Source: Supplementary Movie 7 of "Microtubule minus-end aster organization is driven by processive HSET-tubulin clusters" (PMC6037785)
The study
The authors use purified proteins, outside cells, to ask how HSET behaves on single microtubules and how it organizes many microtubules into larger structures. HSET has an N-terminal tail that can bind microtubules and a C-terminal motor domain.

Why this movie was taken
To look at several motors held together artificially, without added soluble tubulin. His-tagged motors were attached to streptavidin quantum dots through a biotinylated anti-His antibody, at 3 motors per dot. Top panel: full-length EGFP-HSET (1 nM motor, 0.33 nM dots). Bottom panel: EGFP-HSETdelTail, lacking the tail (0.5 nM motor, 0.17 nM dots). Green, HSET; magenta, stabilized, nongrowing GMPCPP microtubules fixed to the glass. TIRF microscopy at 35 °C with ATP. The printed clock (min:sec) runs from 00:00 to 05:49 over 350 frames, about 1 s apart. Scale bar 10 µm. Microtubule ends are not labelled as plus or minus.

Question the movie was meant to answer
How do the green motor-dot particles behave on the microtubules, along their length and at their ends, and does this differ with and without the tail?

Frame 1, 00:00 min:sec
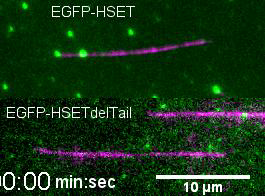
Quantum dots carrying a few HSET motors each have begun to engage immobilized microtubules, and the first ones are already bound. HSET is a homodimeric kinesin-14: its C-terminal motor domains hydrolyse ATP and step toward the minus end, while its N-terminal tail can bind a microtubule independently. In other work, single kinesin-14 dimers are generally poorly processive, because both heads tend to let go before many steps are taken. Coupling about three motors to a dot should let one hold on while another steps, and the tail could add a further, diffusive tether. Deleting it tests whether teamed motor domains suffice for sustained travel, and whether the tail affects retention at an end. Since GMPCPP microtubules cannot grow here, end behaviour must come from the motors and the existing lattice.

At the start, one full-length HSET particle sits at one end of its roughly 16 µm microtubule and another is on the lattice about 3 µm inward. One tailless particle lies on the upper of the two lower-panel microtubules; the other has no clearly bound particle. Particles away from microtubules are probably stuck to the glass. One frame shows neither direction nor polarity, and the panels' different concentrations and noise preclude comparing brightness or binding.

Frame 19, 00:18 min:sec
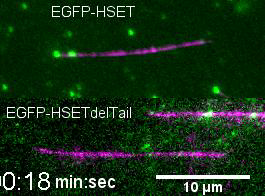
Small teams of HSET motors now travel processively in one direction, with or without the tail. The bright full-length particle on the lattice walks about 1.2 µm toward the already occupied end, averaging roughly 70 nm/s and perhaps slowing, without visible reversals. A dimmer full-length team appears ahead of it at 11 s, walks about 0.26 µm/s and merges with the end particle by 14 s, so the end is already receiving motors. Since kinesin-14 steps toward minus ends, that end is probably the minus end. The particle there stays bound throughout, an early sign of end retention.

Tailless motors can also sustain travel, so coupled motor domains suffice. The first tailless particle advances nearly 1 µm in about 16 s, then is gone by 18 s, probably by detaching. Two others on the same microtubule move the same way, toward its visible end, at roughly 0.2 µm/s or faster, and one on the lower microtubule walks about 1.3 µm in 8 s before it too is lost. A diffusive tail tether might slow the bright full-length team by adding drag, but the dimmer team shows that tails do not always impose a slow pace; the number of engaged motors may differ. No tailless particle has been followed to an end yet.

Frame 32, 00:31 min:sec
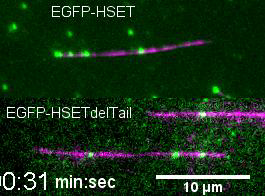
Full-length HSET teams begin to collect at the probable minus end, though not every bound team moves steadily. The bright lattice spot resolves into two particles at 25 s, so the earlier single track may have combined two. One particle walks about 0.1 µm/s to the end, where the signal now extends inward, while its partner barely advances, about 1.5 µm away. The original end particle stays bound. A newly landed team creeps the same way at only about 0.05 µm/s, and another lands near mid-lattice.

Tailless teams still walk in one direction but seem faster: on the lower microtubule one covers about 2 µm in 7 s, near 0.3 µm/s. Two more land behind it, and the earlier of these also shifts its way. On the upper microtubule, one team moves at about 0.2 µm/s, then vanishes mid-lattice, probably by detaching, while another nearly stalls after 24 s. Such pauses could reflect lattice defects, inactive motors or contact with the glass. No tailless team reaches an end, so tail-dependent end retention remains untested.

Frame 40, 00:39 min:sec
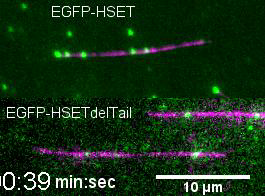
Full-length teams stay attached while walking, whereas two tailless teams let go before reaching an end. No bound full-length team is lost. The mid-lattice one covers about 0.9 µm (0.1 µm/s), and another that lands behind it at 32 s follows at a similar speed. The two teams nearest the probable minus end creep only about 0.3 µm each, and the team at the end holds its place.

Tailless speeds vary more. On the lower microtubule, the leading team walks about 1.7 µm at 0.3 µm/s and is gone by 38 s, roughly 4 µm short of the end; the middle one manages about 0.15 µm/s, then vanishes at 39 s. Both probably detached. The rear team moves at under 0.1 µm/s and stays bound. On the upper microtubule, the stalled team resumes at 0.2 µm/s, so its pause was reversible, arguing against permanently dead motors.

This fits a tail that adds drag but prevents escape, though the sample is small. Tailless end behaviour is still untested.

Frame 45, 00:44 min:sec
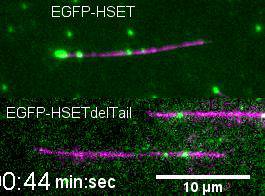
Full-length HSET gathers at the probable minus end both by walking and, apparently, by landing close to it. The team just inside the end keeps creeping outward to within 0.7 µm of the end team. Then at 44 s the gap between them fills within one frame and the combined signal jumps, which is too abrupt for walking and fits a bright new particle binding between them. The three teams behind each walk 0.4–0.5 µm in 5 s, about 0.09 µm/s. One of them had been creeping, so its slowing was temporary. Arrivals accumulate because earlier teams do not leave; motors probably stay bound where the track runs out, perhaps helped by tails gripping the lattice. Merged signal does not show that the teams touch.

Tailless teams still outpace them. On the lower microtubule, the formerly slow rear team speeds up to about 0.25 µm/s, while a new team lands ahead at 40 s and walks at roughly 0.16 µm/s. The upper team continues at 0.17 µm/s, still over 3 µm from its end. Such speed changes within one team could reflect varying numbers of engaged motors. Tailless retention at an end remains untested.

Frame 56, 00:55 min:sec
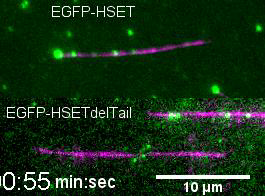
Full-length teams deliver more motors to the probable minus end without visible loss. The elongated end signal compacts into one bright spot, as expected if the last arrival finishes its walk beside teams already held there. Behind it, three teams advance about 0.6, 1.4 and 1.0 µm in 11 s, the nearest slowest at roughly 0.06 µm/s. Crowding could slow it, but it is still over 1 µm from the cluster.

Tailless teams remain faster but irregular. On the lower microtubule the rear team disappears by 46 s, probably by detaching, while the front team walks about 2.4 µm (0.2 µm/s) into a stretch with almost no tubulin signal. This could be a gap between two microtubules, so the earlier assumption of one continuous track is uncertain. On the upper one, the leading team stalls again; by 55 s its signal has extended forward, through either release or a second team. Behind it, one team lands by 51 s and runs near 0.3 µm/s, another at 0.15 µm/s. Tailless end retention is still unresolved.

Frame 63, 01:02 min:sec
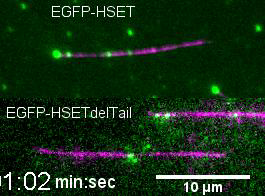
Tailless teams keep walking processively, and one now nears an end. On the upper microtubule, the extended signal separates into two teams, so it was not simply one team slipping free of its stall. The front one covers about 1.5 µm in 7 s (0.2 µm/s) and is within 1 µm of the end; the rear one follows at 0.15 µm/s. Farther back, one team vanishes mid-lattice by 57 s, probably by detaching, while another keeps walking at 0.2 µm/s.

On the lower microtubule, a team crosses the dim stretch and continues onto the brighter lattice ahead. That favours one continuous, weakly labelled track, although two closely abutting microtubules of the same polarity remain possible.

Full-length teams remain slower and none is lost: the three lattice teams advance about 0.5, 0.75 and 0.5 µm (0.07–0.11 µm/s). The nearest keeps approaching the end cluster, which persists, so crowding has not stopped it.

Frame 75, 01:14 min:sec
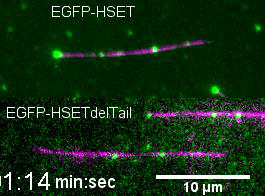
Tailless teams finally reach an end, and the first does not stay. On the upper microtubule, the leading team arrives by 01:06 and is gone by 01:08, probably because the motor heads let go once the track ran out. Photobleaching is possible, but the loss came right at the end. The team behind it walks about 1.9 µm at 0.16 µm/s and is at the end by 01:13, too recently to judge its hold. Farther back, one team keeps walking near 0.2 µm/s. Another particle binds for only about a second at 01:06; a separate team lands at 01:10 and walks about 1 µm in 4 s.

Full-length teams behave differently: the nearest lattice team joins the end cluster, which persists for the whole interval. The next two advance about 0.7 and 1.2 µm in 12 s, and two more have landed behind them. This is the first direct support for tails helping to hold teams at the end, although one tailless loss is thin evidence.

On the lower microtubule, a tailless team clears the dim stretch and continues at about 0.14 µm/s, while another lands behind it.

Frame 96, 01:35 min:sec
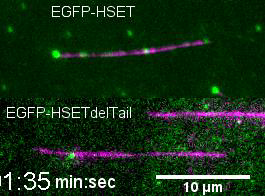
Tailless teams can hold an end for many seconds, but the end then empties. On the upper microtubule, the team that arrived at about 01:13 stays at the end until 01:27, a hold of about 14 s, then is gone in one frame. Another particle binds about 1.5 µm behind it at 01:20 for only about 2 s. Motor heads alone can therefore grip an end for longer than a passing moment, although they still release. A following team is lost mid-lattice by 01:20, and another walks about 3.4 µm at 0.2 µm/s before vanishing by 01:32.

On the lower microtubule, one tailless team covers 4.5 µm at 0.21 µm/s, still about 4 µm short of the end, while its follower is gone by 01:18.

Full-length motors still hold their end cluster for the full 21 s. The nearest lattice team approaches at 0.09 µm/s, and a brighter one creeps at half that. A dimmer one walks about 2.4 µm at roughly 0.17 µm/s, then is lost abruptly mid-lattice at 01:30, so tails neither always slow a team nor always prevent escape. Its lower signal suggests fewer motors, though loss by bleaching is possible. Another team lands near the probable plus end and moves slowly inward.

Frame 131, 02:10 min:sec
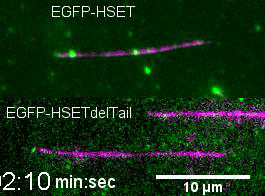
Full-length HSET loses most of its end cluster in a single step, so tail-bearing motors can also leave an end. The cluster stays bright through 02:08, then nearly all of it is gone one second later. Particles stuck to the glass do not dim, and so many fluorophores would not bleach together, so the motors probably detached as one linked unit. It did not slip back: a bright new particle had already landed about 2 µm inward at 02:08, while the cluster was still in place, and it now walks toward the end at about 0.15 µm/s. Weak signal remains at the end, perhaps the team that had walked in just before.

The mid-lattice team creeps at 0.03 µm/s. Another lands behind it at about 01:54, walks roughly 0.15 µm/s and catches up by 02:04; their merged signal then advances at about 0.1 µm/s. The team near the probable plus end edges inward, supporting the inferred polarity.

On the lower microtubule, a tailless team reaches the end at 01:58 and is gone by 02:00. A team then appears 1.7 µm inward, a fresh landing or the same one rebinding, walks back to the end by about 02:07 and is still there at 02:10. On the upper microtubule, another walks about 6.5 µm at a steady 0.19 µm/s.

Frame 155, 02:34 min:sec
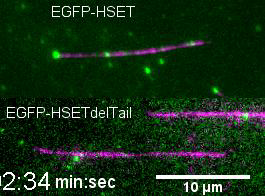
Full-length HSET rebuilds its bright minus-end cluster by walking. The newly landed bright team moves about 1.6 µm in 12 s (0.13 µm/s), merges with the signal at the end, which has itself brightened from about 02:14, then holds there for at least 12 s. One new team can thus replace most of a lost cluster. Mid-lattice, the merged signal advances at about 0.1 µm/s until 02:23, then splits: a bright team runs ahead at about 0.2 µm/s before slowing, while a dimmer one is left behind creeping at 0.03 µm/s. The simplest reading is that a faster team overtook a slow one, having slowed beside it, rather than that the slow team sped up. Another team appears at the probable plus end and walks inward at 0.09 µm/s.

Tailless ends empty again. The lower end team lasts until 02:15, about 8 s in all; a new spot holds there for about 5 s, from 02:25 to 02:29. On the upper microtubule, the long-running team reaches the end at about 02:17 and is lost by 02:20. Tails thus probably prolong retention, though not absolutely. Two new tailless teams walk at about 0.2 µm/s; the lower one covers nearly 3 µm, then is lost by 02:31.

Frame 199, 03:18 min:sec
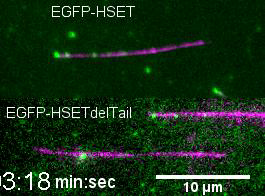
Full-length HSET teams keep supplying a minus-end pool that stays occupied for the whole 44 s. One lattice team walks about 4.5 µm toward it at roughly 0.14 µm/s and joins by about 03:10, and others follow. The end signal dims by about a quarter around 03:00, recovers as that team arrives, then falls again, while glass-stuck particles show no matching dip. Bleaching alone does not predict a recovery, so retention is probably a balance between delivery and partial loss. Tails do not guarantee attachment along the lattice either: the team near the probable plus end walks inward about 1.5 µm, stalls for some 13 s, then disappears within a second at 02:57, probably by detaching.

One tailless team on the upper microtubule pauses for several seconds, then covers nearly 7 µm at about 0.2 µm/s and is about 2.5 µm from the end at 03:18. A newly landed team ahead of it is almost at the end, and one behind runs near 0.25–0.3 µm/s. On the lower microtubule, tailless binding is mostly brief, and the end looks empty. A bright particle lands there at 03:15 and has already moved about 0.4 µm toward the probable minus end by 03:18.

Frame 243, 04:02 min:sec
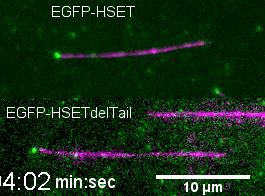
A bright tailless HSET team makes a long, steady run and then holds at the probable minus end. It walks about 5.2 µm in 29 s (0.18 µm/s) without a visible pause, reaches the lower end by 03:47 and is still there at 04:02, at least 15 s later. Motor heads alone can therefore sustain end binding. Its brightness suggests more motors, perhaps clustered dots, so this hold may reflect team size. On the upper microtubule, the leading team is lost by about 03:23; its follower reaches the end by 03:33, holds about 6 s and is gone by 03:39.

Full-length motors occupy their end throughout, joined by the nearest lattice team at about 03:22 and by another that lands close to it at 03:35. Fainter teams behind progress slowly, and one about 3 µm from the end is lost at 03:37, so tail-bearing teams also drop off the lattice. Glass-stuck particles dim markedly, pointing to EGFP bleaching, yet the end stays bright, consistent with retention plus delivery. The tail probably lengthens retention rather than being strictly required.

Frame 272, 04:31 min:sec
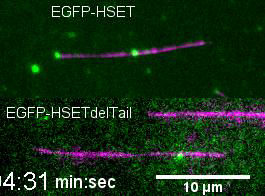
Tail-free motors lose their best-held end team, while full-length HSET keeps its end occupied. The bright tailless team at the lower microtubule's end is gone by 04:07, after about 18 s there. So bright a spot would not be expected to bleach abruptly, so it probably detached. Its hold was only a few seconds longer than the 14 s hold of an earlier, dimmer team, weakening the idea that greater brightness, or a larger team, secured it.

Motor heads still drive travel: one new tailless team walks about 1 µm in 5 s, then is lost mid-lattice by 04:16; another covers about 2.1 µm in 10 s (0.21 µm/s). On the upper microtubule, binding is only brief.

The full-length end signal persists for all 29 s, dimming somewhat, through bleaching, slow loss or both. A bright full-length particle lands by 04:31, about 8 µm from that end; its motion is still unknown. Another, bound to bare glass since 04:21, stays put, as expected without a track.

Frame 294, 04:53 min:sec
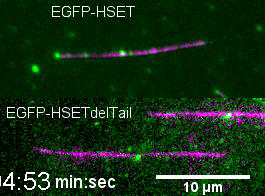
Two tailless teams make long runs toward the probable minus ends, again showing that coupled motor heads need no tail for processive travel. The team on the lower microtubule, already walking at about 0.2 µm/s, slows to under 0.1 µm/s for several seconds, then speeds up to about 0.25 µm/s and covers 4.5 µm in 22 s. It enters the dim stretch without slowing, which again favours a continuous track. Because it was fast beforehand, the slow spell was a reversible hindrance, perhaps one motor binding without stepping well, or a local obstacle. Its signal also weakens, though loss of a motor cannot be told from bleaching. On the upper microtubule, a new team covers about 3.1 µm in 12 s (0.26 µm/s). Neither has reached an end, and no tailless team visibly holds at one.

The full-length end cluster persists. The bright team that landed mid-lattice does walk toward it, at about 0.08 µm/s, then nearly stalls after 04:46; a dimmer team trails by roughly 1 µm. Another, seen ahead from 04:44, moves at about 0.12 µm/s, so the stall is local to one team, perhaps from added tail contacts.

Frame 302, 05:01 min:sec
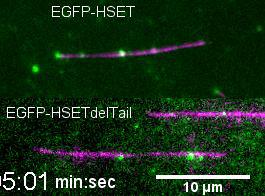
Newly landed tailless motors start stepping within seconds. On the lower microtubule a bright particle binds by 04:54, and its front part moves about 1 µm toward the probable minus end by 05:01 (roughly 0.14 µm/s). From 04:58 the signal broadens, then resolves into two spots about 1 µm apart, the rear one near the landing site. Either a second team landed there or clustered dots separated, with one part failing to step. Ahead, the long-running team covers another 1.8 µm (0.22 µm/s) and clears the dim stretch without a pause. On the upper microtubule, the walking team is lost mid-lattice by 04:56, probably by detaching.

Full-length motors still hold the end cluster. The bright mid-lattice team remains nearly stalled, while one ahead creeps at about 0.05 µm/s. The dim follower also slows, staying roughly 0.8 µm behind the stalled team instead of catching up. Two teams slowing at neighbouring positions could mean a local obstacle on the lattice or a queue behind the stalled motors; so few teams cannot tell these apart.

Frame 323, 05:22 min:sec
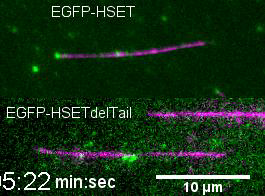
Tailless motors keep walking, but individual teams differ strikingly in whether they step. On the lower microtubule, the leading team covers about 4.3 µm at a steady 0.2 µm/s. The rear of the two spots near the landing site stays fixed until about 05:12, then is lost, consistent with a bound team that cannot step or touches the glass. The bright front spot is gone by 05:04, when another appears nearly 3 µm ahead. That is too far for the usual speeds, so a fresh landing or release and rebinding is likelier than walking. This team creeps at about 0.08 µm/s, then speeds up after 05:15. A second spot appears about 1.2 µm ahead by 05:18, and their signals nearly merge by 05:22.

Full-length motors still hold their end, although its signal roughly halves between 05:02 and 05:06, then partly recovers, while the glass-stuck particle shows no such dip; some motors probably left. The small team ahead of the stalled one walks about 1.7 µm (0.08 µm/s) and by 05:22 is less than 1 µm from the end, about to join. The stalled team creeps about 0.4 µm, then dims abruptly after 05:20 while the glass-stuck particle barely changes, suggesting some of its motors left too. Its dim follower persists about 1 µm behind.

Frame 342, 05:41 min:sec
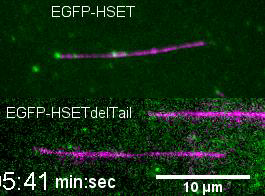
Tailless motors again walk all the way to the probable minus end. On the lower microtubule the leading team covers about 4.5 µm from 05:22 to 05:41 at a steady 0.24 µm/s and is within about 0.3 µm of the end by 05:41. Its signal weakens over the last 2 µm, through bleaching or loss of some motors, so fewer motors may be arriving than set out. The bright pair behind it vanishes by 05:25. Losing both together suggests a linked cluster that detached as one unit, rather than two teams that happened to meet. On the upper microtubule, tailless spots are too brief to track.

Full-length motors keep their end occupied. The small team that had been approaching merges with it by about 05:25, as the end signal brightens. The end dims again at 05:41, but so does the glass-stuck particle, so this need not mean motor loss. The stalled team creeps about 0.4 µm (0.02 µm/s), with a weaker team still about 1 µm behind it, perhaps queued. A faint team lands at about 05:40, some 2 µm from the end.

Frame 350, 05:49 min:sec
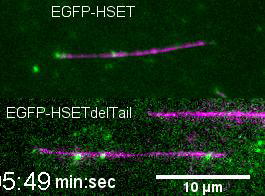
Full-length HSET teams are still delivering motors to the probable minus end as the movie closes. The faint team advances about 1.2 µm in 8 s (0.15 µm/s) until its signal nearly merges with the end cluster, while the bright mid-lattice team barely moves. The end never empties.

The weak tailless team on the lower microtubule completes its walk and stays at the probable minus end from 05:42 to the last frame, at least 7 s. Its signal is much fainter than that of earlier tailless end teams, so even a small or partly bleached team can hold there for seconds; its final dwell is cut off. Tailless teams are also landing afresh on this microtubule, roughly 5, 7.5 and 19 µm from that end. They have been bound for only a second or two, too briefly to measure a walk. The upper end holds no team.

Overall, a few coupled motor domains suffice for minus-end-directed travel. The tail probably slows teams and prolongs end occupancy, since complete tailless holds lasted from a few seconds to about 18 s, whereas the full-length end was never completely vacated. Full-length teams did sometimes detach, however, and the few tracks and different concentrations limit that conclusion.

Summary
Teams of about three HSET motors per quantum dot walk processively in one direction on each immobilized microtubule. From other work, kinesin-14 is minus-end-directed, so their destination is probably the minus end. Coupling presumably lets one motor hold on while another steps. Full-length teams land along the lattice, walk mostly at 0.05–0.15 µm/s with stalls, some at about 0.2 µm/s or faster, and join a cluster at that end, bright by 00:55. Most of that cluster is lost in one step at 02:09, one second after a bright new team has landed about 2 µm inward; this team walks in and restores the end signal by about 02:22. The end then stays occupied, though dimmer, to 05:49. Because GMPCPP microtubules cannot grow, this accumulation needs only landing, walking and retention.

Tailless teams mostly walk faster, about 0.15–0.25 µm/s, some for over 5 µm, and often vanish mid-lattice. They reach ends from 01:06; complete stays last from about 2 to 18 s, and neither end builds a lasting cluster.

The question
Partly answered. Motor-dot particles of both kinds walk in one direction along the lattice, so the tail is not needed for processive travel by coupled motors. Full-length teams are mostly slower and accumulate at the probable minus end (00:55, 01:35, 02:34, 04:53, 05:49). They do sometimes leave: three are lost mid-lattice (01:30, 02:57, 03:37), as is most of the end cluster (02:09), yet weak signal always remains at the end. Tailless teams are faster, leave the lattice more often and hold ends for seconds (01:06–01:08, 01:13–01:27, 02:07–02:15, 03:47–04:05); one faint team is still at an end as the movie closes. The tail therefore probably slows travel and prolongs end occupancy. In other work, kinesin-14 tails are proposed to act as a brake during microtubule sliding, and oligomerized full-length HSET gathers at the end opposite a plus-end marker (PMC13265731). Polarity here is inferred, only one full-length microtubule is shown, bleaching hides slow losses, and twofold higher full-length concentration could itself favour end occupancy through faster delivery.

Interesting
1. Individual teams stall and speed up reversibly. A tailless team slows to under 0.1 and then returns to 0.25 µm/s (04:31–04:53), so tail drag cannot be the only cause; changing numbers of engaged heads could contribute. A faster full-length team seems to catch, travel with and then pass a creeping one (01:54–02:30), suggesting teams hinder but do not block each other. Confidence is high for the speed changes, moderate for the passing, low for the cause. Test with counted motors per dot, two dot colours, tail point mutants and salt titration.

2. Most of the full-length end cluster leaves within one second at 02:09, while glass-stuck particles keep their brightness. That suggests its dots were linked and detached as a unit, rather than leaving one by one. Confidence is high for the sudden loss, low for linkage. Test with differently coloured dots and faster imaging of the end.

3. Tailless teams can pause at ends for up to about 18 s, suggesting that motor heads alone grip terminal tubulin, with the tail extending the hold. Confidence is moderate. Measure dwell times on polarity-marked microtubules at matched concentrations, varying ATP and motors per dot, using the quantum dots' own signal to exclude EGFP bleaching.

